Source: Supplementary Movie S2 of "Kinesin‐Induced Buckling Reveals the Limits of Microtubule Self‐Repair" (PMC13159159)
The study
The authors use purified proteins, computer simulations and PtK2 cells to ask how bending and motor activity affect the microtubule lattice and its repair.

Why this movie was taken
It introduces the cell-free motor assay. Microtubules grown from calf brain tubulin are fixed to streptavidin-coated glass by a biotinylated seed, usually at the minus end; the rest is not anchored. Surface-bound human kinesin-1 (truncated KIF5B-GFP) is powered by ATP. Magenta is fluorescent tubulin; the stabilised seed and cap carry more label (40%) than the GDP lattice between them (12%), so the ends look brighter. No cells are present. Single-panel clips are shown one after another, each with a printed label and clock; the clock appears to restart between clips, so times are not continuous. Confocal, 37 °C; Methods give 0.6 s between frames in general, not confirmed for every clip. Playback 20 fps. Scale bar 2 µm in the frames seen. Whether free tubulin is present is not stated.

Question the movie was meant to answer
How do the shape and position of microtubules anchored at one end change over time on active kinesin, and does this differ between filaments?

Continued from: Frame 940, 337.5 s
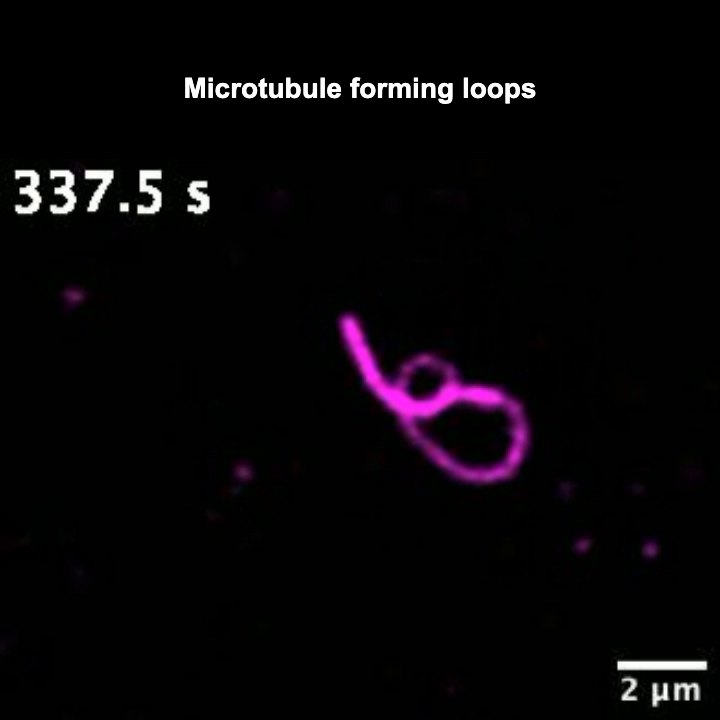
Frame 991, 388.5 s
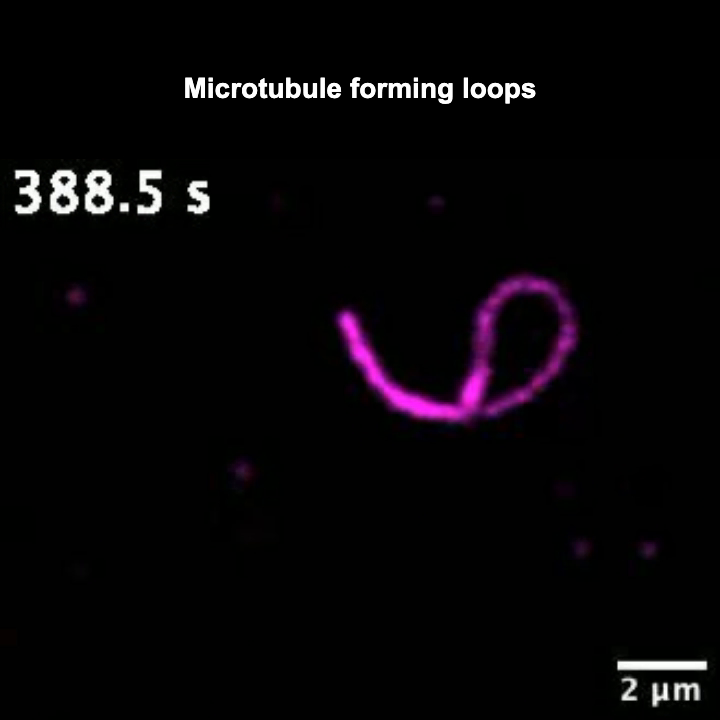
The anchored microtubule loses one of its two loops in a single release, so the coil was a strained, temporary state. Until 355.5 s the larger loop tightens to about 1 µm in radius beside the small ring, while the cap straightens. Both loops are still present at 373.5 s. By 376.5 s the small ring has gone and the whole GDP lattice has sprung out into one wide, open hook that no longer crosses the cap. By 379.5 s it has been drawn back toward a teardrop about 3 µm long, whose seed end reaches the lattice–cap border.

The cap's outer tip barely moves, so curvature can escape without release there, unlike in the beating filament. Losing the ring removes nearly a full turn of bending within 3 s. Probably some kinesins let go and stored bending energy opened the ring. Either the seed spun back most of a turn, or the lattice slipped over itself out of plane; the overlap and the speed leave both possible.

From 379.5 to 388.5 s the teardrop narrows and closes over the cap border, suggesting that motors quickly re-engaged and thrust and elasticity nearly balance again. The lattice remains visibly continuous.

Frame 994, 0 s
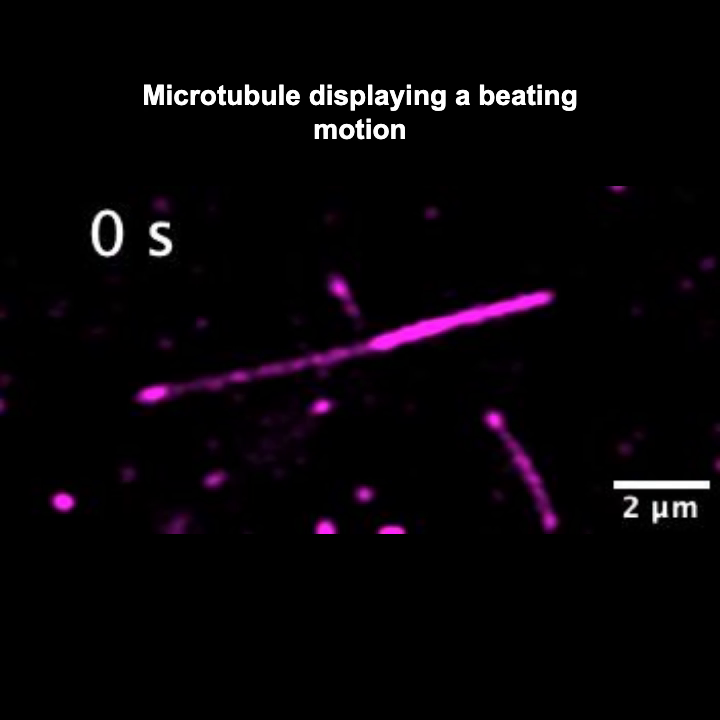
The movie now turns to a third anchored microtubule, which starts almost straight, so its lattice is storing little bending energy. The clock has restarted, so the looped filament did not straighten out. The GDP lattice, about 4.5 µm long, lies in line between a short stabilised segment and a heavily labelled one of nearly 4 µm. By analogy with the looping filament the short segment is probably the seed, but only motion can show which end is held.

Straightness does not prove that the kinesins are idle. A push directed exactly along the axis needs a slight tilt or fluctuation to start a bend, although for a filament about 9 µm long a load of only a few piconewtons should suffice. Either few motors are engaged, or it is captured before buckling or between beats. With a GDP lattice close in length to the first filament's, it can test whether beating recurs; this frame shows none yet.

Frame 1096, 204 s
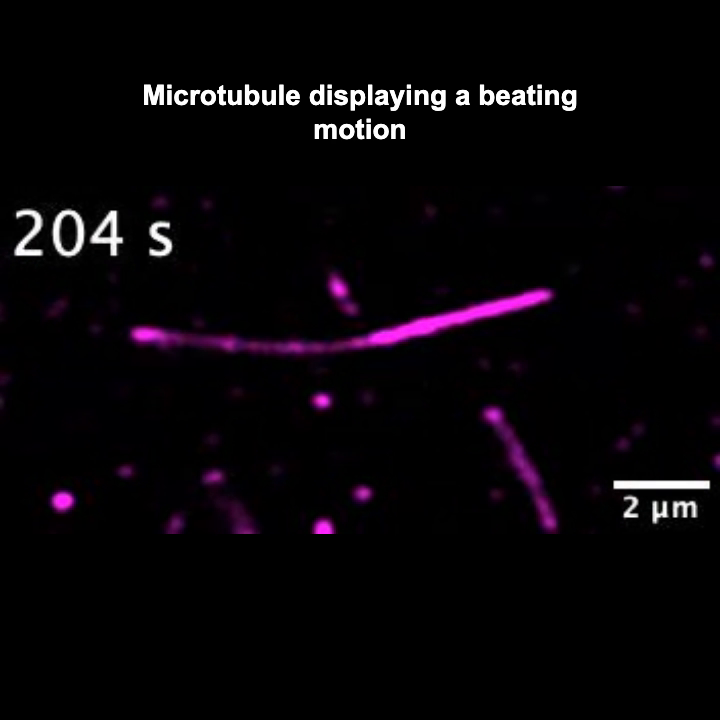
This third microtubule buckles deeply three times, always to the same side, and each time springs back. Its ends draw from about 9 to 5.5 µm apart between 6 and 12 s and stay near 5 µm until 42 s; they close to about 5 µm again at 120–126 s and to about 6.5 µm at 168 s. Recovery is quick: within one 6 s step the lattice is almost straight again after each buckle, at 48, 132 and 174 s. Between buckles it is straight or only slightly bowed, as at 66, 96 and 204 s.

The long stabilised segment's outer tip stays fixed, so it is the seed and the short segment is the cap, correcting my earlier guess. The seed's outer part keeps its angle within about 2° even while its inner half bows by 20–35°, suggesting a clamp, probably several biotin–streptavidin bonds, rather than the first filament's pivot.

No bend of the opposite sign and no bend running to the tip appears, so this "beating" is one-sided buckling and recovery rather than the first filament's travelling wave. Kinesins probably drive the cap toward the seed, then let go, allowing elasticity and the clamp to restore the shape. The first buckle lasts at least 30 s, the others no more than about 18 and 12 s, so motor release is irregular. A free filament crosses the seed just before the first buckle and again as it ends, but the later buckles occur without such a crossing. Part of the lattice dims at 18–42 and 126 s, probably out of focus, since it is continuous afterwards.

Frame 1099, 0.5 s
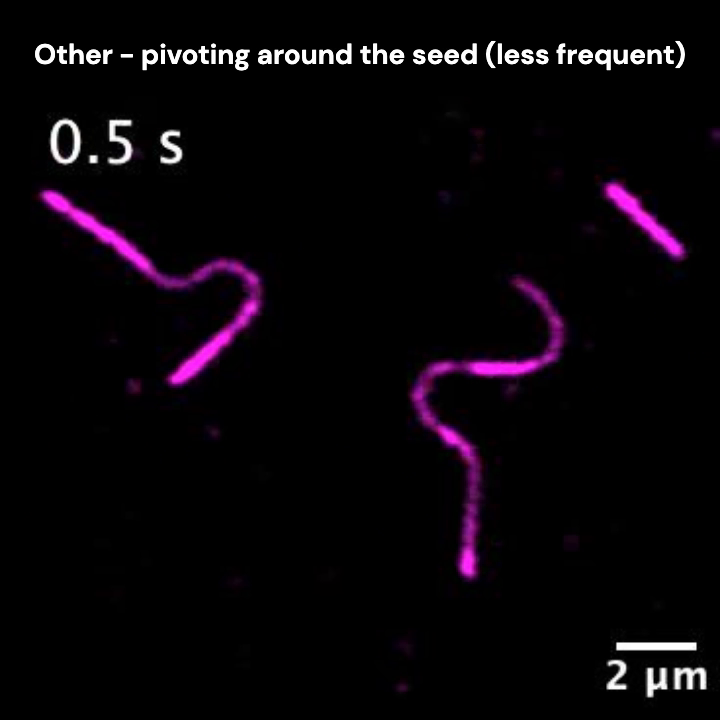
The movie now turns to new microtubules, one of which, according to the title, pivots around its seed. The clock has restarted, so the nearly straight filament did not become these shapes. Two filaments already store bending energy. In one, a GDP lattice of about 3.5-4 µm makes an S and then a hook, roughly 0.8 µm in radius, between two straight stabilised segments.

The other has a heavily labelled segment in its middle, with dim, curved lattice on both sides. It may be a seed elongated from both ends, two filaments joined end to end, or an overlap. A short, uniformly labelled rod nearby stays straight, probably a seed or fragment without GDP lattice.

Pivoting needs an anchor that can swivel: kinesin thrust on a bent arm is off-axis, so it exerts torque about the seed. The first beating filament also pivoted, so sustained rotation with preserved curvature would distinguish this behaviour. This frame shows neither rotation nor which ends are held.

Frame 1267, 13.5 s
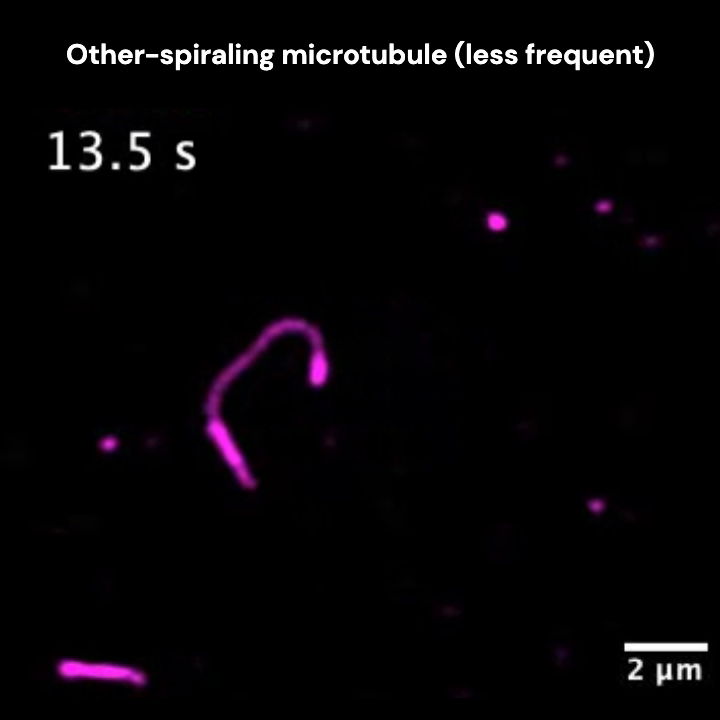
The movie shows two more anchored behaviours, pivoting and, in new filaments after another clock restart, spiralling. In the pivoting clip, the filament with a heavily labelled middle swings its outer arm around a small labelled patch that holds position throughout. Bends form beside the patch and move outward; the arm flips to the other side at 12.5–14.5 s, flips back by 30.5 s, and nearly repeats its 1.5 s shape about 29 s later. Its heavily labelled middle moves with the arm, so it is not the anchor, contrary to one earlier option. The roughly 3 µm of lattice on the patch's other side stays straight and its end stays fixed; if the patch is the seed, kinesin would compress one side and stretch the other. The other filament reverses its cap and regains its starting shape in about 27 s, while its seed holds its angle within about 2°, so beating may not need a pivot. That seed turns about 15° only in the last seconds.

In the spiralling filament, the short seed's tip stays within about 0.3 µm while the seed turns one way by roughly 270° in 13.2 s, with a pause at about 9–12 s. Its roughly 4 µm GDP lattice keeps the same sense of curvature. The cap's outer tip averages about 1 µm/s, compatible with kinesin thrust. Off-axis thrust on a swivelling anchor probably sustains this rotation instead of reversing the bend.

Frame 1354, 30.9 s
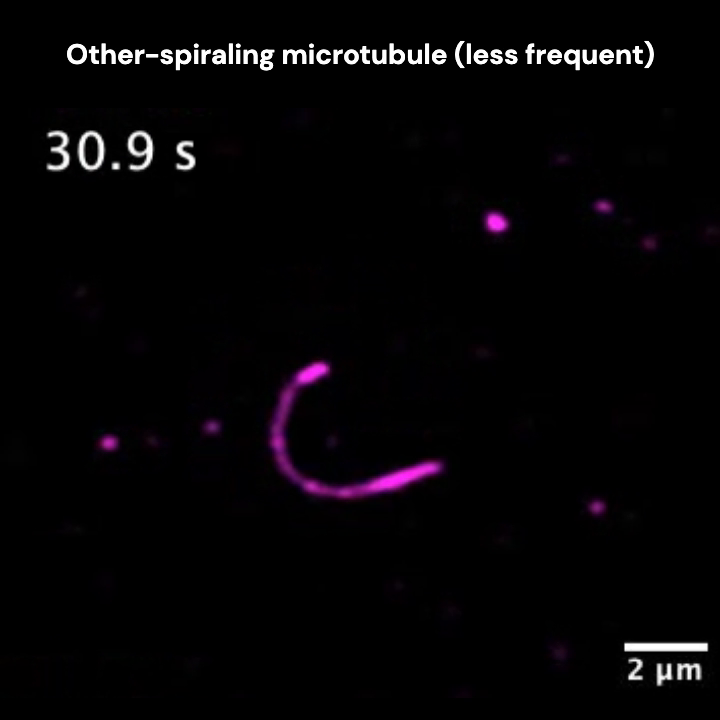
The anchored microtubule keeps spiralling by turning around its seed instead of sending bends out through its tip. The seed's tip stays within about 0.3 µm while the seed swivels roughly 240° further in the same sense as before, bringing the total to about 1.4 turns. The cap circles lattice-first, its tip moving at about 1 µm/s until 24.9 s, typical of kinesin thrust without the elastic whipping of the beating filament.

The rotation is stepwise. The seed hardly turns at about 17–19 s, and stops altogether from about 24 to 29.7 s while the cap slows to about 0.4 µm/s. During this longer stop a slight opposite bend appears at the seed–lattice border, resembling an incipient beat. The seed then jumps by about 45° within 0.6 s and the bend is gone, supporting the idea that a free swivel prevents reversal; the anchor or nearby motors probably stuck briefly. In simulations of pinned filaments, motors near the pin working close to stall can clamp it transiently and so turn rotation into beating (PMC12056559). The filament's total turning falls from about 240° to 140° by the end of the stop, then recovers to about 170°, so the coil does not tighten steadily. The lattice remains visibly continuous.

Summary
Each anchored microtubule is an elastic rod driven by kinesin-1 into its own seed. Glass-bound motors walk toward the plus end and push the filament minus end first, so the GDP lattice is compressed and buckles. Because thrust follows the filament's axis, each bend redirects the load.

In the first filament, bends of alternating sign travel from seed to cap, each sense repeating every 18–24 s for about five beats, before the filament nearly stalls at 109–119 s. A second filament starts as a loop at 1.5 s, reverses into a nearly closed loop of opposite sense at 34.5–37.5 s, stalls as a hook (about 65–187 s), springs open at 253.5–259.5 s, winds into a two-loop coil by 337.5 s and loses one loop between 373.5 and 376.5 s. A third buckles three times to one side (12–42, 120–126 and 168 s) and springs back. In the 0.5–33.5 s clip, one filament swings about a fixed patch and back in about 29 s, and another beats in about 27 s. The last spirals one way around its seed, about 1.4 turns by 30.9 s, in steps. Free filaments in the first clip glided nearly straight, so anchorage is probably what turns thrust into bending.

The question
The movie answers partly. It shows clearly that anchored microtubules change shape continually, and that filaments differ: travelling alternating bends (0–108 s, first clip), looping and coiling (1.5–388.5 s), one-sided buckling and recovery (0–204 s), side-to-side pivoting (0.5–33.5 s) and one-way spiralling (to 30.9 s). A filament can also change regime: the first stalls after several beats, and the second passes from one beat-like reversal to a stall and then to coiling. It does not show why they differ, since lattice length, anchor freedom and motor engagement vary together. Each behaviour rests on one or two examples, so frequencies cannot be judged. "Regular" fits the first filament's order and, within about 15%, its timing, but not the depth of the seed's bending or the late stall.

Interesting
1. The first filament's cap tip whips at nearly 3 µm/s (73.2–75.0 s), about three times the speed of free filaments in the same clip, and the looping filament's cap jumps at least 2.4 µm in 3 s as its coil opens (256.5–259.5 s). Stored bending energy may tear motors loose or push them faster. The speed is fairly certain, the mechanism less so. Imaging single kinesins during whips, or varying motor density, would test it.

2. Anchor freedom may select behaviour: the spiralling seed swivels, whereas the third filament's seed looks clamped and buckles to one side. The slight opposite bend whenever the spiralling seed sticks (about 24–29.7 s) fits simulations in which motors near the pin clamp it transiently and turn rotation into beating (PMC12056559). Motor density is a rival: this study's own simulations give one-sided bending and return at 123 motors per µm² and loops at 494. Confidence is low, because a filament in the pivoting clip beats with its seed almost fixed. Comparing single-biotin with heavily biotinylated seeds at matched length and motor density would test this.

3. Strongly bent filaments can stall, as at 109–119 s, while a free filament still glides until about 116 s, so general ATP loss is unlikely. The looping filament's cap also stays put for over 100 s, twice, while its seed end keeps bending. Engaged motors may balance elasticity, or inactive kinesins may grip the cap. The pauses are clear, the cause open. Optical-trap force measurements, or adding known fractions of rigor kinesin, could separate these.

